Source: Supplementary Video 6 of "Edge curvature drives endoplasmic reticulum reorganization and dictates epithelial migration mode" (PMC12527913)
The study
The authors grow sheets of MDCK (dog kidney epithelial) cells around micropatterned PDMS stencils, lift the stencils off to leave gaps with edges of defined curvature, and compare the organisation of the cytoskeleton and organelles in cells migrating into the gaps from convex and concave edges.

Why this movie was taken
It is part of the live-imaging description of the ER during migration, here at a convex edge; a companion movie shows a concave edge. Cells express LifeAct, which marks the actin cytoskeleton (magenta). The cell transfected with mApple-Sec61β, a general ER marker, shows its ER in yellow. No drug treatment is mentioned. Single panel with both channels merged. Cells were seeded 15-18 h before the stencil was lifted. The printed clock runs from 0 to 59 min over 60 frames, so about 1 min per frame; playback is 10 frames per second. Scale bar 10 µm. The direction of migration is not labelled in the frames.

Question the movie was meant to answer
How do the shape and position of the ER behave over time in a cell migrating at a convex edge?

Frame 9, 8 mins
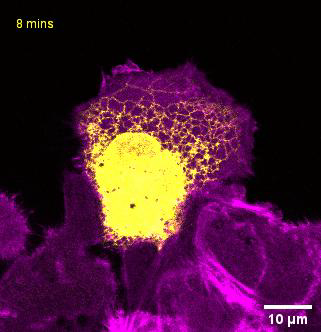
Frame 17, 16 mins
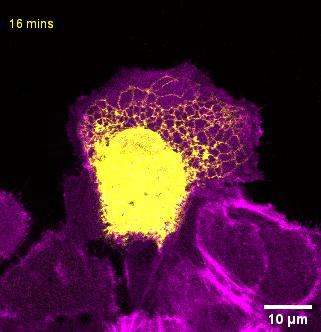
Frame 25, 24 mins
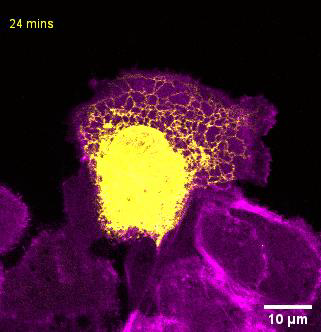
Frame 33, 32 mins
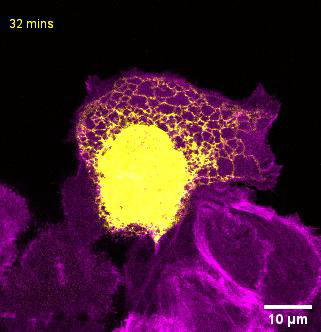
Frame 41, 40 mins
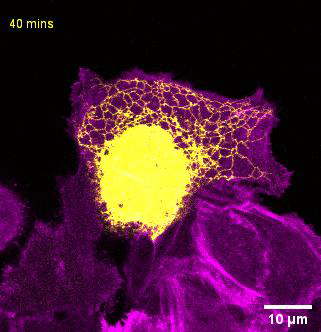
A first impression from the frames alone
ER seems to colonise lamella once actin ruffling stops, not at a fixed time after the lamella forms. Seen: the flank's lower corner keeps an ER-free tip while its LifeAct lobe ruffles, and Sec61β tubules reach the tip at about 44-45 min, just as the lobe collapses to a point. The opposite lobe is still ruffling and mostly ER-free at 59 min, more than 20 min after it began to broaden. The front fills by 16-24 min, when it shows little ruffling. Established in other cells: retrograde actin flow can hold microtubules and ER back from the edge. Inference: local actin state gates ER entry, which could explain the variable delays in the notes better than lamella age does. Counterexample: an ER arc formed behind an active front ruffle at about 4-8 min, so any exclusion is partial and limited to the outer zone. The order of events rests on a few cases in one cell.

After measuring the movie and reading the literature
ER trails the cell edge, not ruffling
In one migrating kidney cell, new lobes of the cell edge start almost empty of endoplasmic reticulum and are filled within minutes to tens of minutes, but filling did not wait for actin ruffling to stop: in one of three lobes it clearly came before the lobe shrank, and in the other two the timing does not decide the matter.

What could not be tested comes first: this is one cell with three lamellae, without actin-flow or microtubule data, and no other opened movie allows the timing to be repeated.

Each lamella begins poor in ER. The front gap shrinks from about 6 to 2 µm by frame 25, the right corner tip holds about 4-6 µm until frame 42, and the left lobe tip is still 7 µm from ER at frame 60. That part of the first reader's account is right, 3 of 3.

The proposed order, ruffling stops and then ER enters, is contradicted in 1 of 3 and not decided in the other 2. At the right-lower corner the ER tip moves out 4.6 µm between frames 21 and 36 while the lobe's actin becomes more active, and steps out again at frames 42-44. The edge peaks at frame 45 and shrinks from frame 46. The last step leads by only 2 minutes, so 'just as the lobe collapses' is nearly right for the final gap, but most of the entry came earlier, during ruffling. At the front, the first ER arc advances under a bright ruffle; after that ruffle ends the sector waits 7-10 min, and a less ruffled sector fills at about the same time. In the left lobe the tip stays empty while ruffling, as reported, though ER behind it advances about 4 µm.

Over the edge, ER advance goes with edge advance in the same and next five minutes (rho 0.39, 0.33), ER 0-4 min behind. In 14 filling events ER advance exceeds edge retreat in 11. Evidence the other way: the edge is still or retreating in 11 of 14; edge jitter falls in 8 of 14, including all three right-flank sectors; and higher rim actin precedes smaller ER advance (rho -0.18 to -0.34). That last measure is confounded, since high rim actin also accompanies small gaps, and rim actin falls in only 3 of 14 events. Edge jitter overall predicts nothing (rho 0.06, 0.04), but it was not validated as a ruffle detector.

The simplest reading is that ER trails the edge, so new lobes start empty. The concave movie, with ER 0.6-1.0 µm from the edge and no broad lamellipodium, is consistent. The mechanism is inferred. The source paper already reports tubules growing forward at convex edges and their need for microtubule coupling. The nearest opened paper shows lamellipodial flow partly excluding ER in T cells. A weak contribution of actin flow in the outer few micrometres remains possible. The finding is ordinary.

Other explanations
1. Actin state gates ER entry (first reader). For: 3 of 3 lamellae ER-poor at the rim; filling mostly at still or retreating edges (11 of 14); rim actin against next ER advance -0.18 to -0.34; retrograde flow moves ER tubules in Jurkat cells. Against: order reversed at the right corner, by 2 frames for the last step but over 15 frames for the earlier advance; 7-10 min delay at the front; rim LifeAct falls in only 3 of 14 events. Strict gate about 10%; weak contribution in the outer few micrometres about 40%, compatible with the best explanation.
2. ER arrival stops protrusion, through ER-PM contacts. For: at the right corner ER reaches its farthest point at frame 44, edge peaks at 45; induced contacts retract the front in other migrating cells. Against: 78-110° filled and did not clearly retract; the lag curve favours edge before ER. About 8%.
3. Gap closure is only edge retreat. For: 3 of 14 events (54-62°, 126-142°) are mostly retreat. Against: the other 11. About 10% as a full account.
4. Detection limit. Changing the threshold 20-45 moves front gaps by up to a few micrometres; very thin tubules could be missed. About 7%.

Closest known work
Nearest: PMC4956410 (opened), Jurkat T-cell synapse: ER tubules extend toward the lamellipod, occasionally cross its border, then retract or move centripetally with actin flow. Same: lamellipod is a partial ER barrier. Differs: spreading T cell, flow measured and perturbed. What would be new is only the setting (epithelial cell at a convex gap edge), and the gating itself is not supported here.
PMC3632088 (opened): migrating PANC-1 cells; ER-PM junctions form near the leading edge, close to the inner layer of polymerised actin. Differs: junction puncta, not tubules.
PMC11236710 (opened): migrating cells have ER tubules in front and contacts behind; inducing contacts retracts the front. Differs: no ruffle timing.
PMC12527913 (source, opened): tubules grow in the direction of migration at convex edges.
PMC7090928 (abstract only): growing microtubule tips extend ER tubules.

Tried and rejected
3 µm rim LifeAct change and CV: find the visible front ruffle (peak about 35) but correlate with smaller gap, because the band enters ER-filled cortex when the gap is small; not used for either side. Outer 1 µm rim p90: same caution. Edge jitter: cleaner of ER signal but not validated as a ruffle detector. Polar unwrapping misses ER near the bottom corner, so remeasured in boxes; 'ER-free area' there includes spaces between tubules and the neighbour, not used. ER threshold 20/30/45: trends hold, absolute values shift. Not run: actin-flow and microtubule tests (not imaged), and a lobe-age analysis (too few lobes).

